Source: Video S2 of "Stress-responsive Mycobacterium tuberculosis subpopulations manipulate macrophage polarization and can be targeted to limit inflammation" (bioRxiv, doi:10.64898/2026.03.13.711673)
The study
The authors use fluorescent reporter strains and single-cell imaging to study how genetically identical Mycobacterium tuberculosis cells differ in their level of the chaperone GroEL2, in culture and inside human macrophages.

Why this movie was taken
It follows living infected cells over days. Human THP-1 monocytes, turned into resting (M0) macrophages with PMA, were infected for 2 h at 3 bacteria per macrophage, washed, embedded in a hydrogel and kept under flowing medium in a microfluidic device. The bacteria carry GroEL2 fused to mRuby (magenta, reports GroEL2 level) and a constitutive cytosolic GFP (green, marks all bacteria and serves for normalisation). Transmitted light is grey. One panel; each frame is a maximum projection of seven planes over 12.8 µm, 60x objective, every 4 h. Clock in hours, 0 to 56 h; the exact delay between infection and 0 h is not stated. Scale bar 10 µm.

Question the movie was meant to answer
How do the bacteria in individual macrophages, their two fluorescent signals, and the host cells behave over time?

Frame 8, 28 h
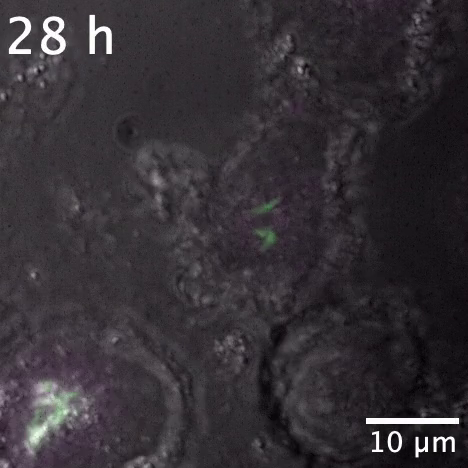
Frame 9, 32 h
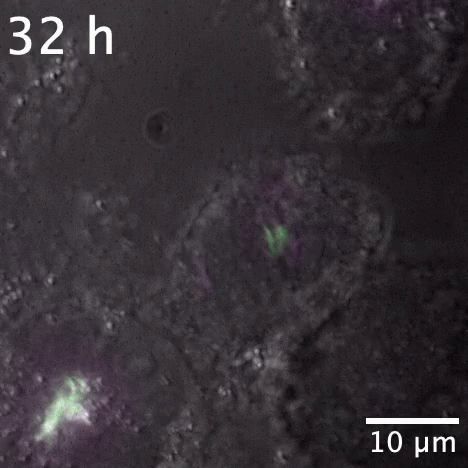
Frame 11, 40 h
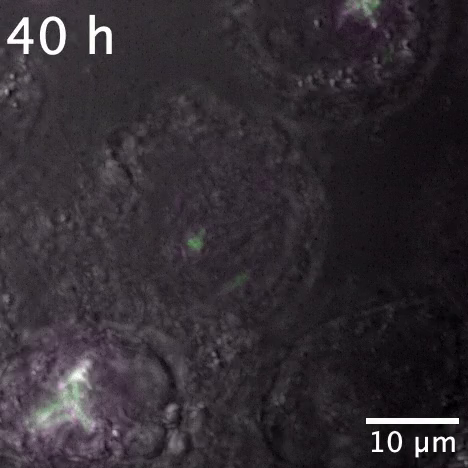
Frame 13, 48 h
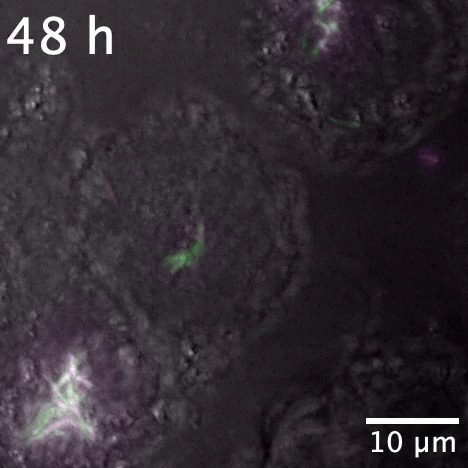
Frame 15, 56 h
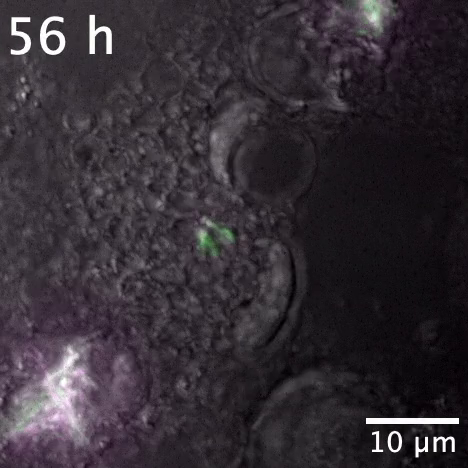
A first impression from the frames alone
GroEL2-mRuby rises late relative to GFP inside a growing bundle, starting in one arm. Seen: the bundle's signal balance is nearly steady to about 32 h. One side-arm tip then becomes relatively rich in GroEL2-mRuby, followed by the arm pointing into the host (36-40 h) and most of the lattice (48-56 h). The stem on the opposite side stays GFP-richer longest. Replication alone should raise both signals together, and mRuby bleaching would lower the ratio. Inference: chaperone content per bacillus rises in a spatially ordered way, from local crowding, a different micro-compartment (phagosome versus cytosol) or descent from a GroEL2-high founder. Overlap, depth, GFP loss and display saturation could mimic part of it.

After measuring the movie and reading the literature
TB bundle's chaperone signal dips, then recovers late
In one macrophage packed with tuberculosis bacteria, their chaperone signal relative to a constant green marker falls early, stays flat for about a day and then climbs by about a quarter, later on one side of the clump than elsewhere.

The host at lower left contains one bundle of bacilli that grows from 2,037 to 4,559 pixels between 32 and 56 h. The first reader saw its GroEL2-mRuby rise late relative to GFP, starting in one arm.

Some tests could not be made: there are no raw planes, separate channels, control reporter or markers of host death or compartment. Only one of three foci rises clearly. The upper-right focus rises weakly (0.72 to 0.81) and is often cut by the frame; the central one stays at 0.40-0.52.

In the bundle the late rise is seen. Background-subtracted mRuby/GFP is 0.71-0.77 from 12 to 36 h, then climbs to 0.95 at 56 h. GFP is not lost: its integrated signal doubles while mRuby rises 2.6-fold. Saturation and misalignment are small. With diffuse haze filtered out the rise is smaller but remains. Against this, red haze grows, GFP dips at 36 h with a focus-like change, and the foci that rise are the dense ones, so optics may supply part.

The earlier balance was not steady, as the reader thought: it falls from 0.86 at 8 h to 0.71 at 16 h, so the late phase is a recovery.

The order between parts is half right. The side arm is richer at 32 h, the top arm rises by 40-44 h, and the left stem lags to 52 h. But the side arm does not rise (0.98 to 1.00, with a dip), so it is a standing difference and not a shown starting point. Four of five regions rise. Bacilli move between regions, and this is one bundle.

The cause is untested. Crowding is not favoured: the bundle core is no richer than its edge, and the axenic colony in Video S1 falls, with its core lowest; stationary culture is brighter, however. A host change at 36 h fits the texture and the bundle's steadier shape, and annexin V-positive hosts carry higher ratios in the paper, but a focus change fits the same data.

The paper calls foci relatively stable, yet Figure 5F plots many that fall until 24-30 h, and by eye about 8 of about 13 long traces end higher. Its snapshots instead fall by 48 hpi. The focus-level rise is thus already plotted; only the order inside one bundle is not, and it is weakly supported. Nearest outside paper opened: PMC5319838, clump growth in dead macrophages. Interest is low.

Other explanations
1. Optical or display effect (thicker bundle, red out-of-focus haze, focus change at 36 h, contrast offset in a compressed merge): about 35%. For: magenta excess around the bundle rises from 12-14.5 to 16.5-18.5; host-free magenta excess is a little higher late (3.5-6.7 at 0-28 h; 4.2-6.5 at 32-56 h); the two dense foci rise and the sparse one does not. Against: high-pass ratio rises too; central focus flat.
2. Outgrowth of GroEL2-high bacilli: about 15%. For: paper links ratio to growth (Figure 5G); bacilli can move or grow between my boxes. Against: 4 of 5 regions rise, including those low at 32 h.
3. Crowding or local starvation: about 10%. For: stationary-phase culture is brighter (Figure S4B). Against: bundle core is not richer than edge (0.74 v 0.80 at 32 h, 0.95 v 0.95 at 56 h) and Video S1 core is lower.
4. Phagosome versus cytosol: about 5%, untestable without a marker; the lagging stem leaves it open.
5. Bleaching or GFP loss: about 5%. mRuby gets the heavier exposure (100%T 0.1 s v 10%T 0.05 s), so bleaching should lower the ratio; integrated GFP doubles.
Causes overlap; numbers do not sum to one.

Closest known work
Nearest: the source preprint, opened; Figure 5F plots the same ratio per focus in the same assay. Left over as new: only the order between parts of one bundle.
PMC5319838, opened in passages: Mtb grows as a clump in dead macrophages; same heavy-clump setting, no chaperone reporter.
PMC13288934, opened in passages: Mtb-Timer ratio heterogeneity in macrophages; reports replication, not GroEL2.
PMC5399554, opened in passages: GroEL2 (Cpn60.2) stays with bacteria at 24 h and spreads beyond phagosomes at 48 h in RAW cells; export, not a per-bundle ratio; may bear on the magenta haze.
Abstract only: PMC5350509, replication in necrotic macrophages; PMC8989358, reporter heterogeneity at lesion scale; PMC3430963, WhiB1 represses groEL2.

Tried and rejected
Misregistration: best shift zero. Saturation: few pixels. Fixed left-right optical gradient: points to image lower-left or below at 8-24 h and right at 32-56 h, so unlikely, though fits are weak (R2 0.05-0.59) and the vertical part is mostly of one sign. Gradient strengthening with time: no, R2 0.44 at 32 h, 0.05-0.31 later. Haze as the whole cause: high-pass ratio also rises, but less. Crowded core richer: no. Central jump to 0.65 at 56 h: 0.52 with a local ring, not claimed. My first draft called the rise near-parallel; region intervals show that the stem lags, so this was corrected. A check failed on a software argument and was rerun as a check.

